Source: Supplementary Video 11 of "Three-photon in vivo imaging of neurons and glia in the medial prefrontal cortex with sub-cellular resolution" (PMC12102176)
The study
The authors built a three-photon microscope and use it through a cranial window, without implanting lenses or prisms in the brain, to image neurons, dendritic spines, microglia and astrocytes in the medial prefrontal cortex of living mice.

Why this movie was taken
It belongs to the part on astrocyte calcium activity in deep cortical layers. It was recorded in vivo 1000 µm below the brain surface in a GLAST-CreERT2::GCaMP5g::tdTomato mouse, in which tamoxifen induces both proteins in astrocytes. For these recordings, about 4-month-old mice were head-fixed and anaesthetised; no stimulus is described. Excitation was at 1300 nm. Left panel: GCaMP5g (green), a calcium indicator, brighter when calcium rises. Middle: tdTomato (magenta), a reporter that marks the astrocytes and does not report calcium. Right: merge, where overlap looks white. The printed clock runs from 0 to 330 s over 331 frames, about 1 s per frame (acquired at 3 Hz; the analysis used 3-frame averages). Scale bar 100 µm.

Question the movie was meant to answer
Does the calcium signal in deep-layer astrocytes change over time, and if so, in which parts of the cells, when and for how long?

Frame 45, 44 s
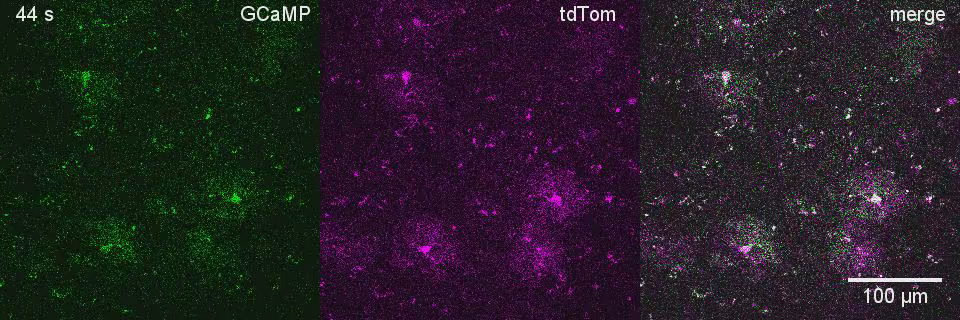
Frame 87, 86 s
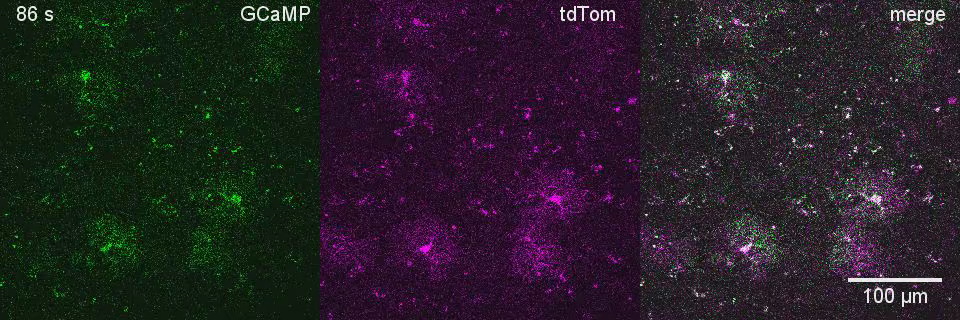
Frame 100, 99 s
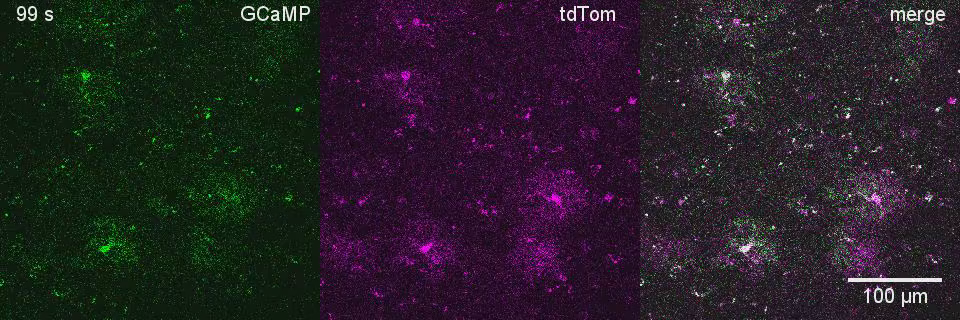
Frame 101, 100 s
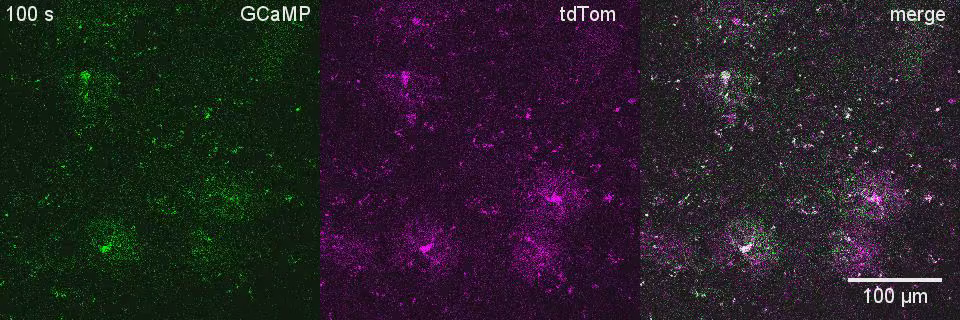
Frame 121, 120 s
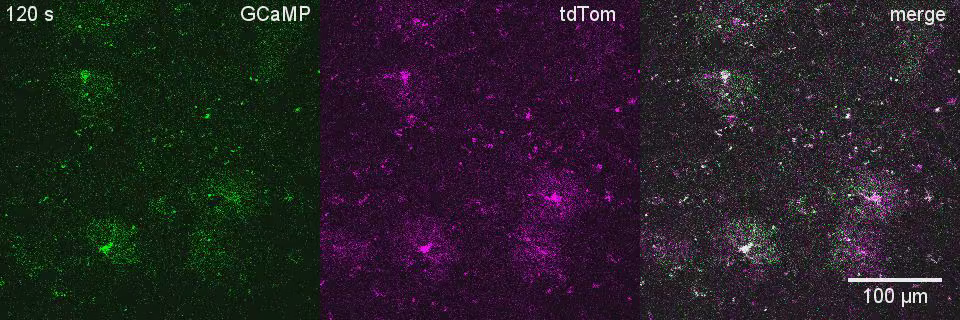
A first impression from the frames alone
Somatic calcium changes regime, from brief separate events to an elevation of minutes with a rising floor. Frames and notes: the upper right-hand soma fires at 43-47 s and returns to rest, then at 73-98, about 111, about 125 and 133-142 s. From about 172 s it stays raised to the end, with a trough near 216 s that remains above the early resting level. The lower-left soma follows a similar course and stays raised from about 157 s. tdTomato stays level or falls slightly, so refocusing is an unlikely cause. Established: long spontaneous plateaus have been reported in superficial astrocytes of anaesthetised young rats. Inference: calcium clearance falls behind release, or store-operated entry takes over, so events merge. Such a switch within minutes, in two cells 1000 µm deep and without a stimulus, is not explained by the background. It could be biology or a response to being imaged.

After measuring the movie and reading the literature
Deep astrocytes drift into lasting high calcium
In one five-and-a-half-minute recording from an anaesthetised mouse, the cell bodies of three of five labelled deep astrocytes moved from a low calcium signal with brief events to one that stayed two to three times higher, and the movie cannot tell whether this is spontaneous or a response to the imaging laser.

What drives the change cannot be tested here: there is no dark interval, power series, temperature record or drug. What can be shown is the change itself, in three of five labelled astrocytes in one recording.

After registering the frames on tdTomato, I measured GCaMP in each cell body against tdTomato and nearby neuropil. The upper right cell fires at 43-47 s, returns to rest, then fires on a floor that climbs to about 3.5 times the early ratio. The lower left cell reaches about 2.3 times and stays above half its plateau from 156 s. The reader missed a third, the top upper-left cell, which rises 2.2- to 2.4-fold. The other two labelled cells are not clearly outside the range of 78 control puncta, so this is not a rise of the whole field.

Focus does not explain it. When frames of equal tdTomato are compared, the rise remains in all three cells. At most one punctum in 78 changes as much as any of them.

'Regime change' needs trimming. Fast fluctuations do shrink in two of the three cells, but the third stays active. The upper right cell fits a ramp better than one step, and the lower left does not separate them. Slower calcium clearance is not shown: some late declines are still fast.

The source paper plots this same recording. In Fig. 4f the traces of A3 and A5 stay raised in the second half; A1 looks nearly level there, which disagrees with my measure. The text counts discrete peaks, and a search found no mention of a sustained elevation in astrocytes.

Long plateaus are known. In anaesthetised rats, 52% of superficial astrocytes showed at least one in ten minutes, averaging 160 s. Three of five cells is close to that, so a spontaneous plateau is as likely as my other candidate, a response to imaging, at about 40% each. For imaging: the change goes one way and does not return to rest; about 200 mW was used near 1 mm in another mouse line; warming is predicted beyond 80 mW at that depth; and excessive power has been reported to evoke astrocyte surges within minutes. Against it: two cells are spared, the power used here is not stated in what I read, and heat-shock staining after microglial imaging was negative.

What is left as new is modest: a known kind of event, seen at 1 mm in mouse prefrontal cortex, building up through successive events. The practical point is that event statistics from this recording rest on a baseline that moves.

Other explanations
1. Spontaneous astrocyte plateaus, about 40%, equal to the imaging response. For: in anaesthetised rats 52% of superficial astrocytes had at least one plateau over 50 s in 10 min, mean 160 s (PMC387267), so 3 of 5 is close to expectation; staggered onsets; two cells spared. Against: no complete termination in the window and a stepwise rising floor.
2. Brain state (anaesthesia lightening), about 12%. For: several cells move in the same direction. Against: no common onset. No physiological record to test it.
3. Focus or lateral drift alone, about 3%. For: 2 µm drift, uneven tdTomato loss in arbors, one of 78 puncta with G/R fold 2.44. Against: equal-tdTomato frames keep the rise in all three cells.
4. Red-to-green conversion of tdTomato or another display effect, under 5%. Against: green gain does not follow red loss consistently (pixel r -0.45, +0.35, +0.17, +0.40 in A5, A3, A4, A2); A5 green repeatedly falls back until about 216 s.
Reader's mechanism (clearance lags release, or store-operated entry): untested. Maximum decline after A5 peaks falls from 0.37 to 0.06-0.16 per s, but A3 still declines at 0.24 per s at 144 s and A1 at 0.19-0.23 per s at 228-257 s. Slower decline on a high floor is also partly built into the measure.

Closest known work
Nearest: PMC387267 (Hirase 2004; opened, passages). Same: spontaneous somatic plateaus over 50 s, scored apart from 5-50 s spikes, in anaesthetised animals. Differs: juvenile rat, superficial layers, Fluo-4, two-photon. Left as new: the same kind of event at about 1 mm in mouse mPFC, with a floor that rises through successive events within one recording.
PMC2424136 (Takata and Hirase 2008; opened, passages): surges of mean 32-35 s under anaesthesia; compared early and late minutes for a laser effect and found none; cites laser-induced surges within minutes (Wang 2006, Takano 2006; not opened).
PMC8490155 (Streich 2021; opened, passages): deep three-photon astrocyte calcium at 784-862 µm; surface power 0.5-22 mW stated for its 3PM depth series; warns of photosensitivity; no plateau seen in the passages read.
PMC7028383 (Wang 2020; opened, passages): heating limits for 1320 nm imaging; neurons, not astrocytes.
PMC12102176 (source; opened): plots these traces.

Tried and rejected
Withdrawn from my first draft: that every soma and arbor rises. A2 and A4 somata overlap control puncta; arbor G is up 1.19-1.39 in four arbors but these were not given a matched control, so I do not build on them. Withdrawn: that the rise starts within 1-3 min in all cells (A1 is later).
Rejected: focus as sole cause (matched frames, puncta); display saturation; consistent red-to-green conversion.
Not claimed: synchrony. A5-A3 zero-lag r -0.23; best of 61 lags 0.49 at 14 s, untested. A5-A1 r 0.21, p 0.01, A3-A1 r 0.04, p 0.40: one of three pairs.
Not claimed: slowing of decay.
Not used: Video 14, whose neuronal floor rises 1.25-fold but whose first frames are dim overall. Searches for infrared-induced astrocyte hyperactivity gave no such paper.

